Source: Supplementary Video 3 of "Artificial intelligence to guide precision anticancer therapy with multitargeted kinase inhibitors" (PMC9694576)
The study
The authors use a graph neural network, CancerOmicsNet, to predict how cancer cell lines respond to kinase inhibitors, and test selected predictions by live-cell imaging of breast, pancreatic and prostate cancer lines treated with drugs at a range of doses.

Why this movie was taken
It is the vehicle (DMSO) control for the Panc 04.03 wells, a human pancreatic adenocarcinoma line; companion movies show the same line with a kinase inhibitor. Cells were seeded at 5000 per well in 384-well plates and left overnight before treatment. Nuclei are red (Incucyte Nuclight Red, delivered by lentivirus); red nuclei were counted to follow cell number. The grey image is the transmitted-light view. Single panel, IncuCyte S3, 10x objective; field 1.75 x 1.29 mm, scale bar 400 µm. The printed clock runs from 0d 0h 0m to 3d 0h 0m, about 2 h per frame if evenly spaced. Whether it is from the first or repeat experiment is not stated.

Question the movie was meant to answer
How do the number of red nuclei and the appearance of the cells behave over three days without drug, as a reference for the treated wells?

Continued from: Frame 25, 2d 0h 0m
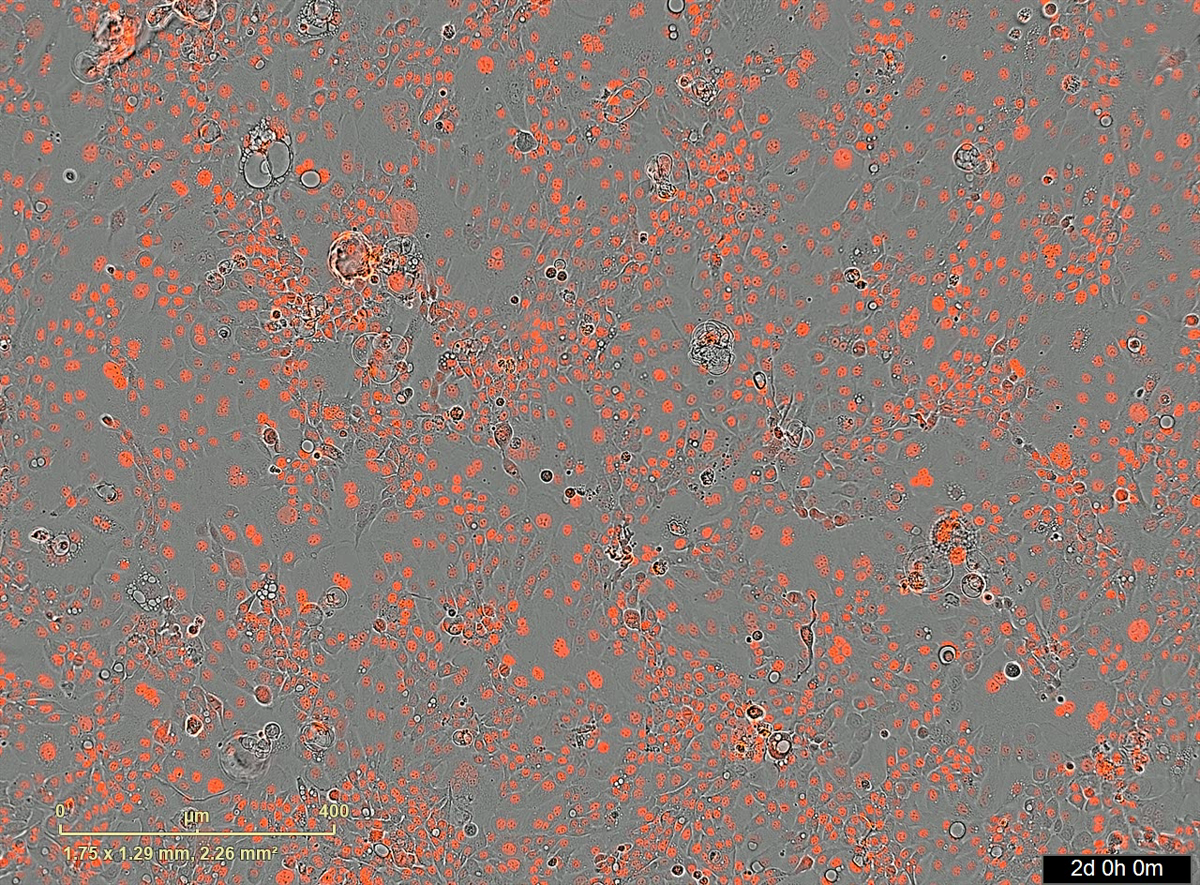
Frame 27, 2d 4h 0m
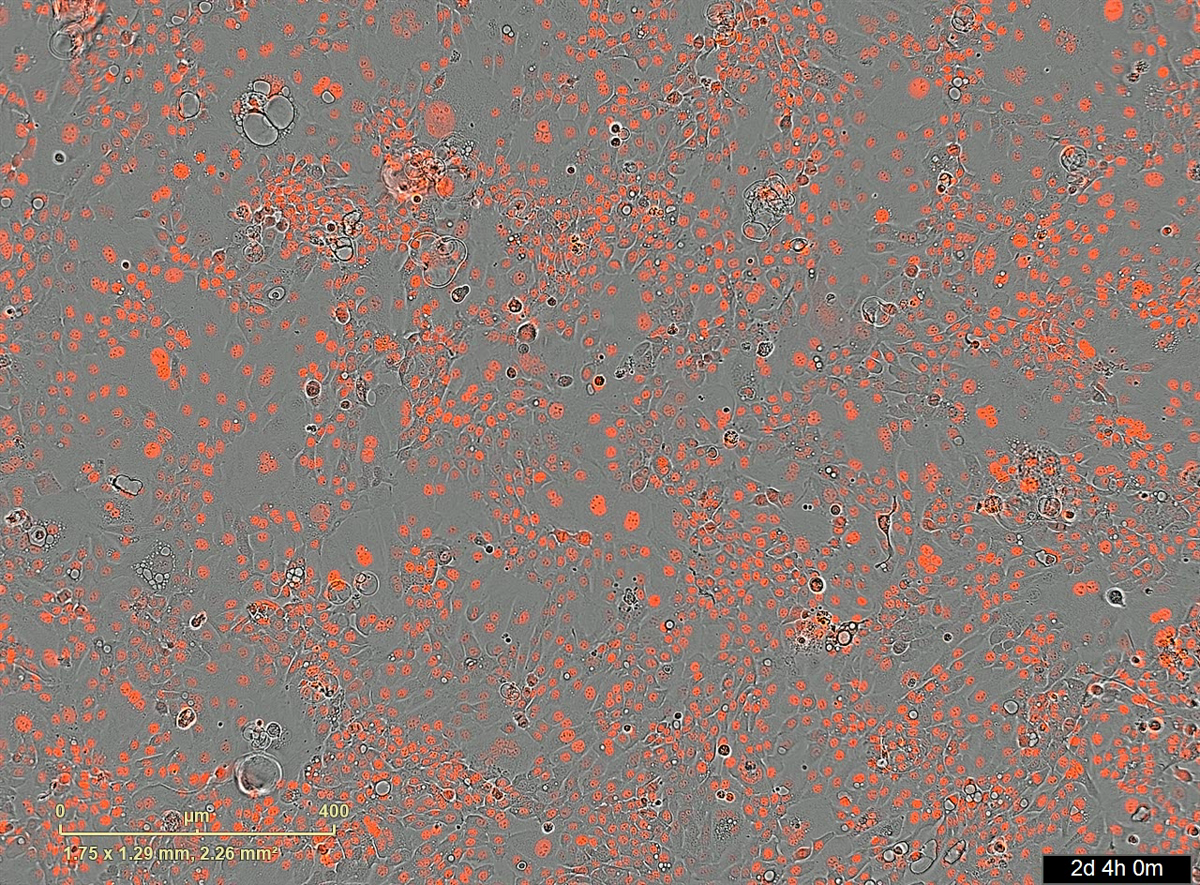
The sheet now flows as a broad stream that veers toward the upper right, so movement is coordinated over many cell widths. The central foamy aggregate and the small dark bodies beside it each travel about 220 µm, faster after 50 h. Since they keep pace, the aggregate is probably carried by the sheet, which weakens my loose-attachment idea. The spindle-shaped cell covers about 190 µm but turns and slows, while lower-left cells barely move, so tissue shear persists.

Compaction has reversed: the round clump at upper left loses its smooth outline, and the granular clump on the right flattens and spreads. A clear blister beside the latter is gone by 50 h, probably collapsed. Re-adhesion to the sheet or stretching by the flow could spread these cells; shedding is also possible. The vacuolated cells at upper left enlarge their clear compartments, perhaps by fusion or fluid uptake. Flow across the field edges still obscures net proliferation.

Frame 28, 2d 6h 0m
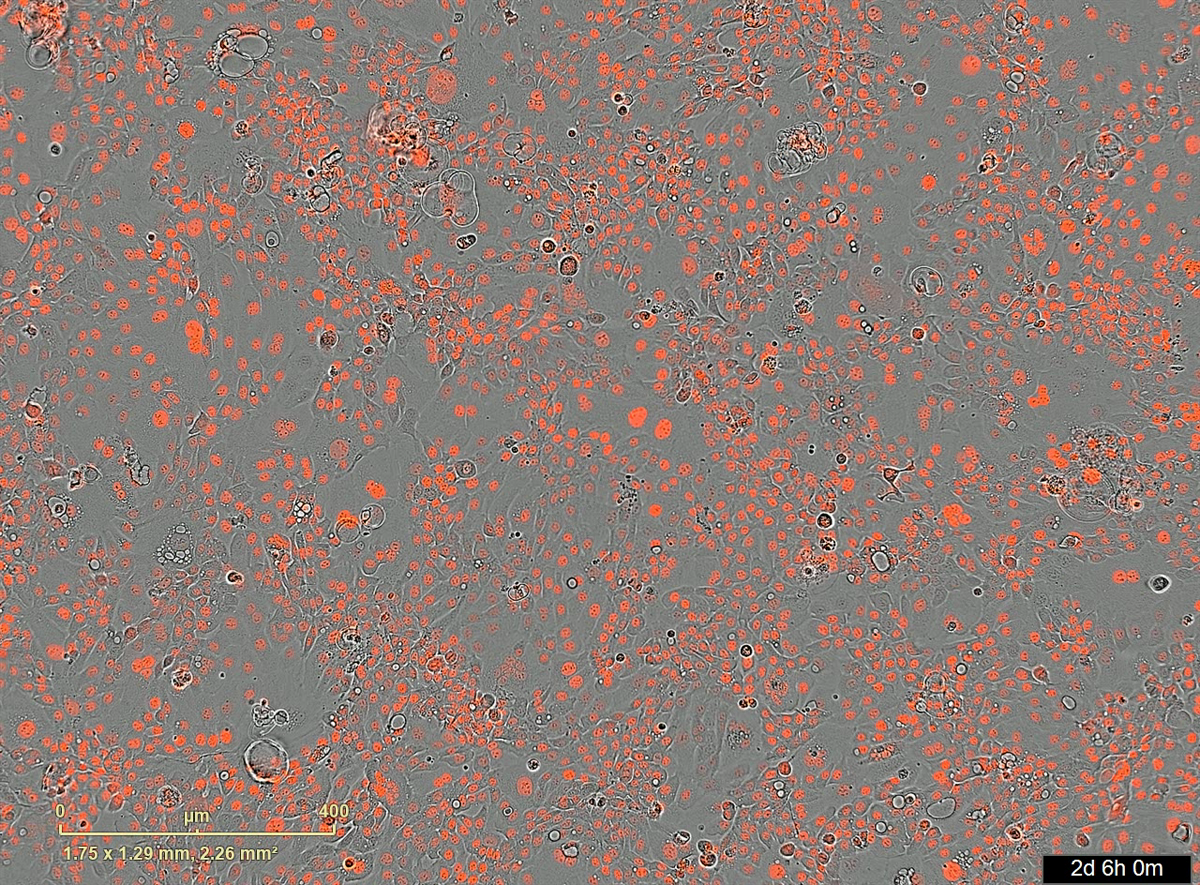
The sheet's stream now fans out as it nears the upper edge, so cells are being pulled apart there as well as carried along. The central cells lead: a pair of large nuclei and a granular body near them each travel about 140–150 µm in 2 h. Vacuolated cells at upper left go about 95 µm up and slightly left, the right-hand granular clump about 90 µm sideways, and the lower-left sphere barely 25 µm. The large nuclei stay together throughout, consistent with one binucleate cell or tightly joined neighbours. The spindle-shaped cell becomes branched as it travels, probably extending several adhesive protrusions.

Several clumps carry clear, thin-walled blisters. The lobed one at upper left, traceable since about 40 h and three-lobed by 48 h, now shows its bulges more distinctly with a smaller ring inside, and others stand out beside it. Fluid-filled cysts or swelling membranes of dying cells are possible; so long a persistence favours a stable structure, and turning or focus could account for the clearer outline. The right-hand clump has a similar clear rim, so its earlier widening may partly be blistering rather than spreading.

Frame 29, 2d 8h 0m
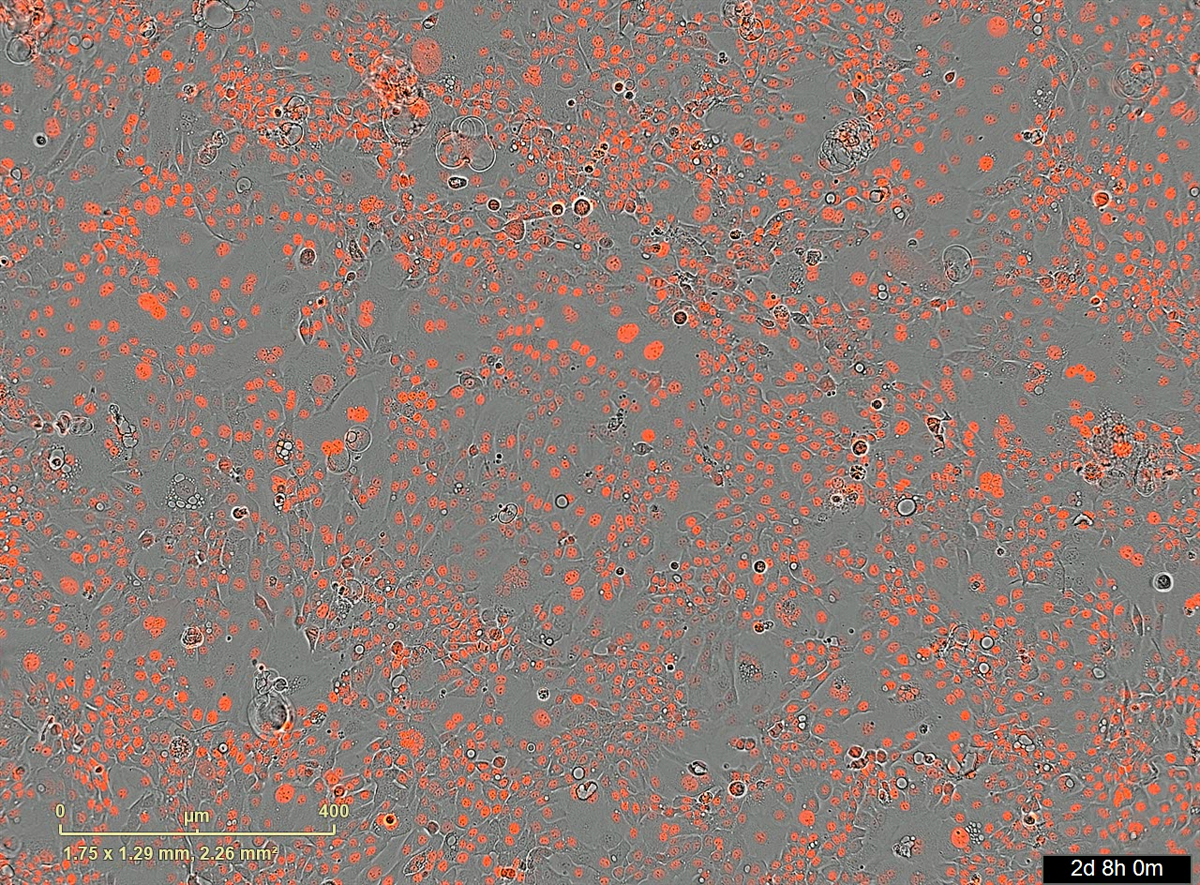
The upward stream has spread to the lower-left part of the sheet, so cells that had been nearly anchored are now being drawn along. The lower-left sphere rises about 65 µm and the foamy vacuolated cell near it about 80 µm, while the central pair of large nuclei slows slightly to roughly 120 µm. Toward the upper right, cells move about 60–85 µm, mostly sideways, but at the lower right they shift less than 40 µm and a rounded body there hardly moves, so shear continues. Mechanical pulling through junctions could recruit the followers, though local crawling may contribute. On the left, thin elongated cells border broad, flat areas with few nuclei, fitting stretch where neighbours diverge.

The spindle-shaped cell apparently retracts its branches as it travels, so those protrusions were probably transient. Blisters persist in several clumps, and one beneath the upper multilayered clump becomes more distinct; their persistence makes focus alone less likely. The lower-left sphere keeps a similar diameter, but its rim doubles and its dark contents appear off-centre, more consistent with tilting or rolling as it is pulled than with fluid loss.

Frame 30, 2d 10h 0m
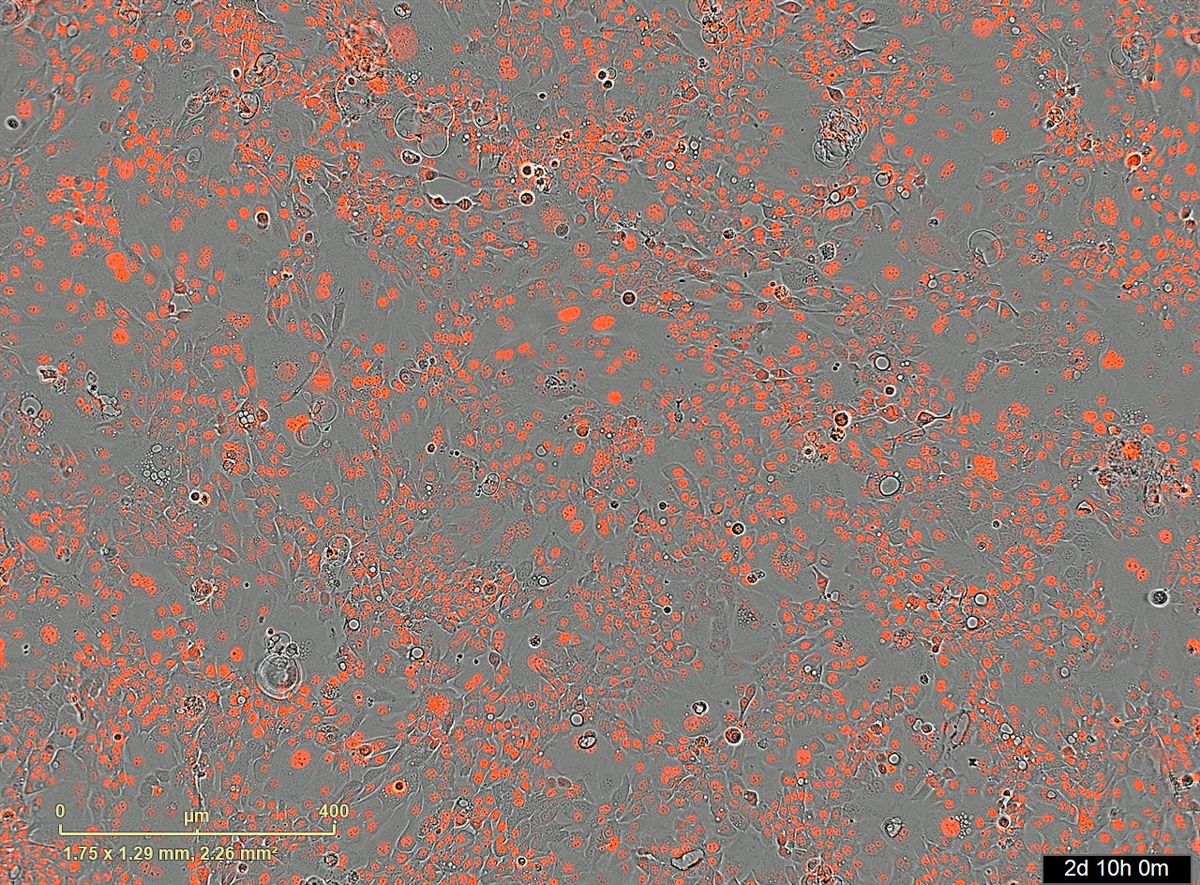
The sheet is being pulled thin enough to open small gaps while its stream slows and turns. Beside the blistered upper clump, cells now border a smooth-edged hole about 80 µm wide, and a smaller one may be opening among the sparse cells farther left. Cells at the corners look compact and drawn out. Junctions or adhesions have probably failed under tension, letting neighbours recoil, although loss of a dying cell could leave the same gap; a round, dark body lay near the larger site before it opened.

The central pair of large nuclei travels about 85–90 µm, now mostly sideways toward the left, and cells at left move about 75 µm up and outward. Cells toward the upper right go the opposite way, about 50–60 µm up and right, so the flow diverges around the region where the hole opens; at the lower right, cells shift only about 20–30 µm.

The lower-left sphere rises about 60 µm and again shows a smooth, complete rim at nearly the same size, as expected if it is rolling with its neighbours.

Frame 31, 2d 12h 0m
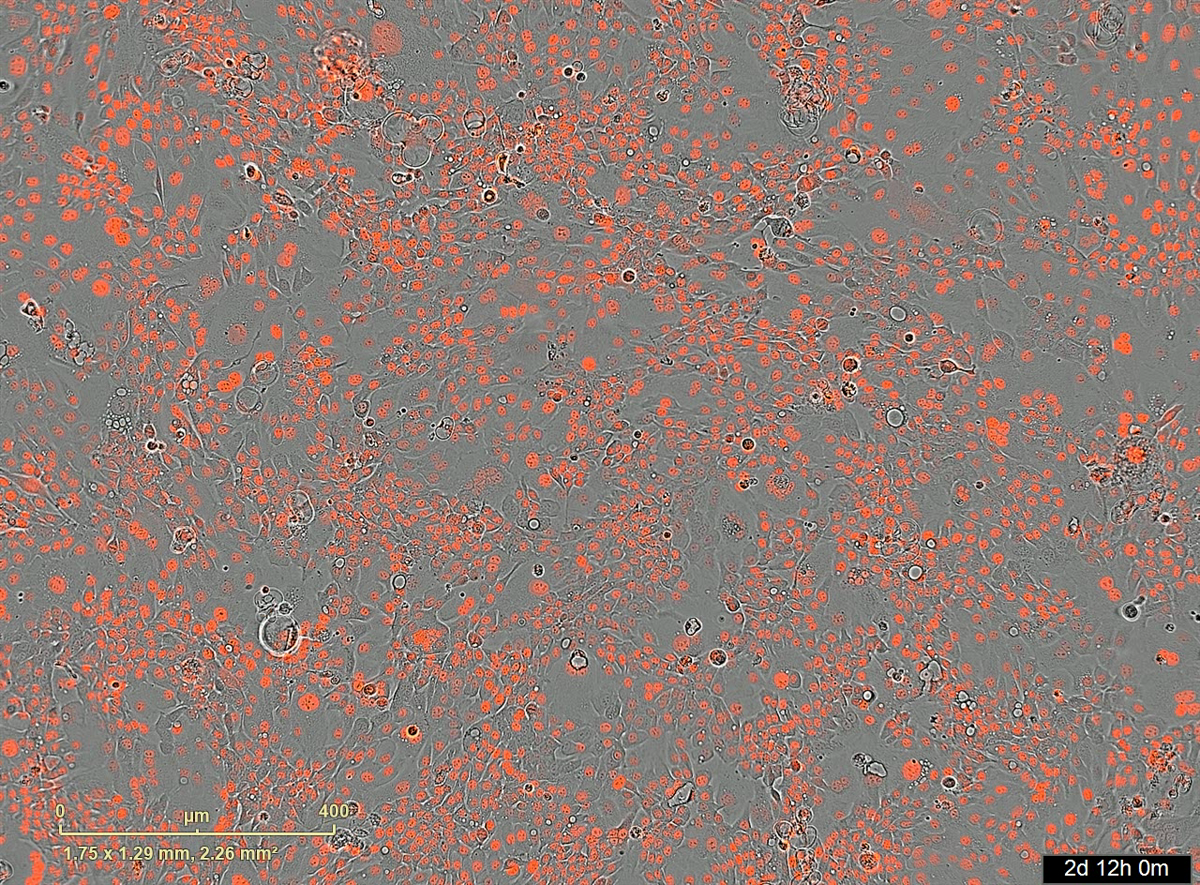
The sheet's flow has picked up again in the lower centre, so followers are now closing on slower cells ahead. Vacuolated and rounded cells in the lower centre rise about 115–120 µm in 2 h, while markers around the middle of the sheet rise only about 45–60 µm and the right-edge clump hardly moves. Ahead of this push the flow splits: left-hand cells travel about 85–115 µm up and outward, and the spindle cell moves up and slightly right. Along the upper part and at the lower right, cells already drift left by about 50–100 µm, the start of a sideways turn.

Cells have largely closed the hole beside the blistered upper clump. Compression from below could have brought its edges together, with crawling or contraction helping, so the tear was local and reversible.

The lower-left sphere rises another 60 µm and looks slightly smaller, with a clearer interior and an internal fold, probably an intact cyst changing volume or turning. The pair of large nuclei is no longer identifiable with confidence; mitosis, death or lost focus are all possible.

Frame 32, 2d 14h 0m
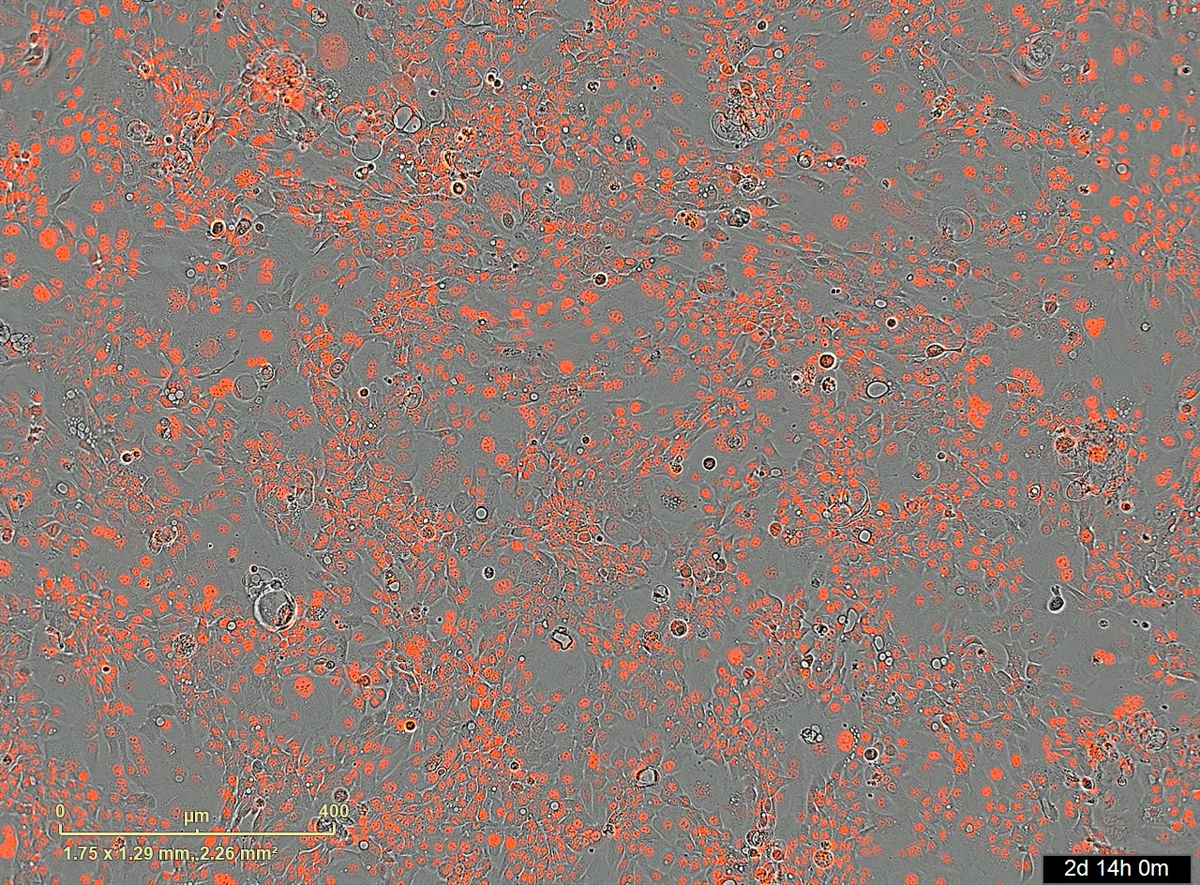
The sheet's stream has turned sideways, and opposing movements are squeezing its upper part. The two upper multilayered clumps and the granular body near the upper-right edge each travel about 90–100 µm toward the left margin, with a slight downward drift, while lower central cells still move upward as well as sideways. Where these flows meet, cells in the upper left crowd together and elongated neighbours align with the sideways stream. Cells at lower left shift little sideways, so stage drift cannot explain the turn. Crowding ahead may have redirected the cells, with traction reoriented through junctions, but cause and effect cannot be separated.

The formerly slow right-edge clump now moves about 60 µm, and a dense cluster enters below it, so immigration persists. The lower-left sphere slows to about 40 µm. Beside the lobed blisters, one rounded structure appears larger and partitioned, suggesting swelling or fusion of fluid-filled spaces, although rotation or focus could contribute. The count still cannot isolate division.

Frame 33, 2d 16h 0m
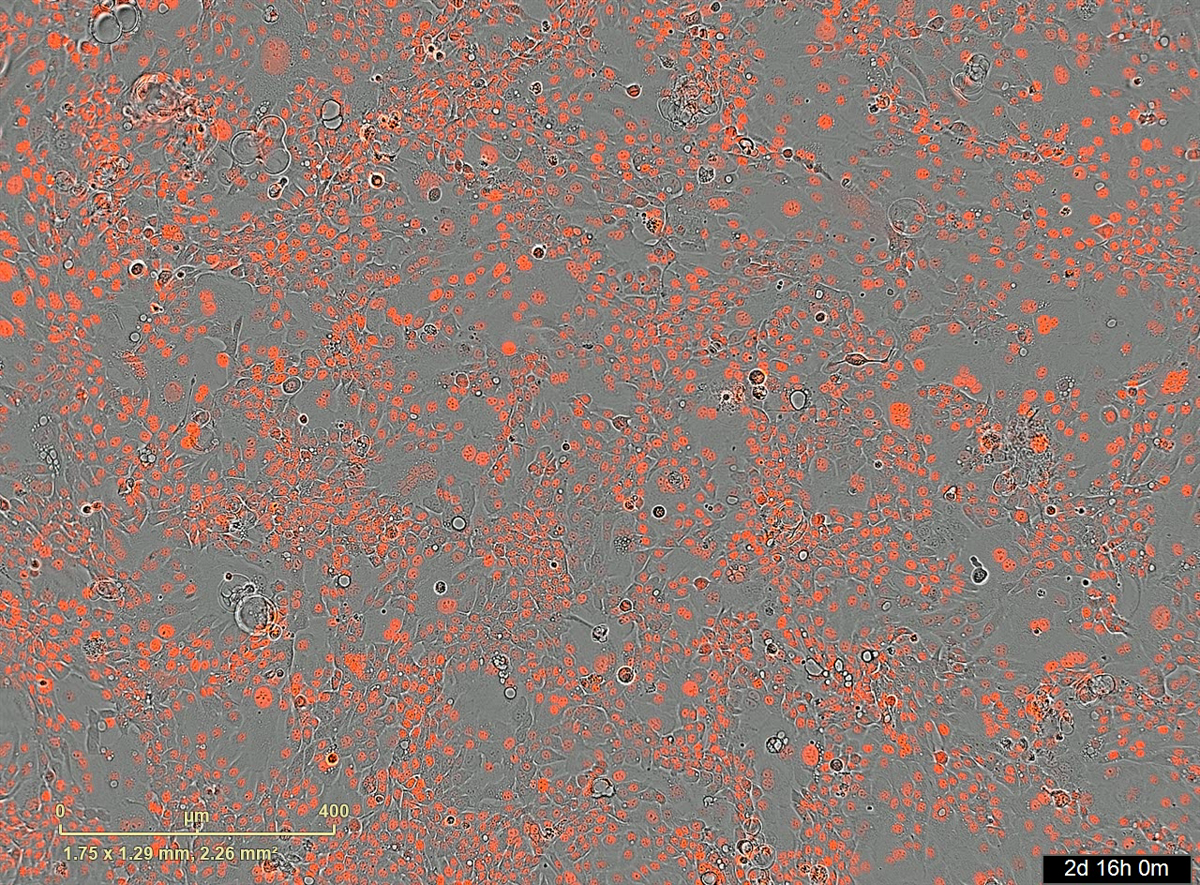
The upward stream has given way to a broad leftward flow that dips downward through the left and lower-central sheet, so cells that were pushing against the sideways flow have reversed to join it. Small dark bodies and a foamy cell in the lower centre travel about 100 µm down and left. At left, a vacuolated cell moves about 95 µm, mostly downward, while the spindle cell and right-hand clump go about 105–120 µm, chiefly left. The lower-left sphere shifts only about 30 µm, so this is tissue flow with shear. Crowding may have redirected the stream, with neighbours reorienting traction through junctions, but these frames do not show the cause.

Cells leave across the left edge while others enter at right, so the count remains an exchange. The lobed blister keeps the three smooth, clear compartments it has shown for many hours as it is carried along, which fits stable fluid-filled spaces better than short-lived blebs. The right-hand clump looks looser and more granular, perhaps shedding dying cells. In the left interior, broad flat areas with curved margins persist beside paired nuclei, probably very spread cells, although small gaps are possible.

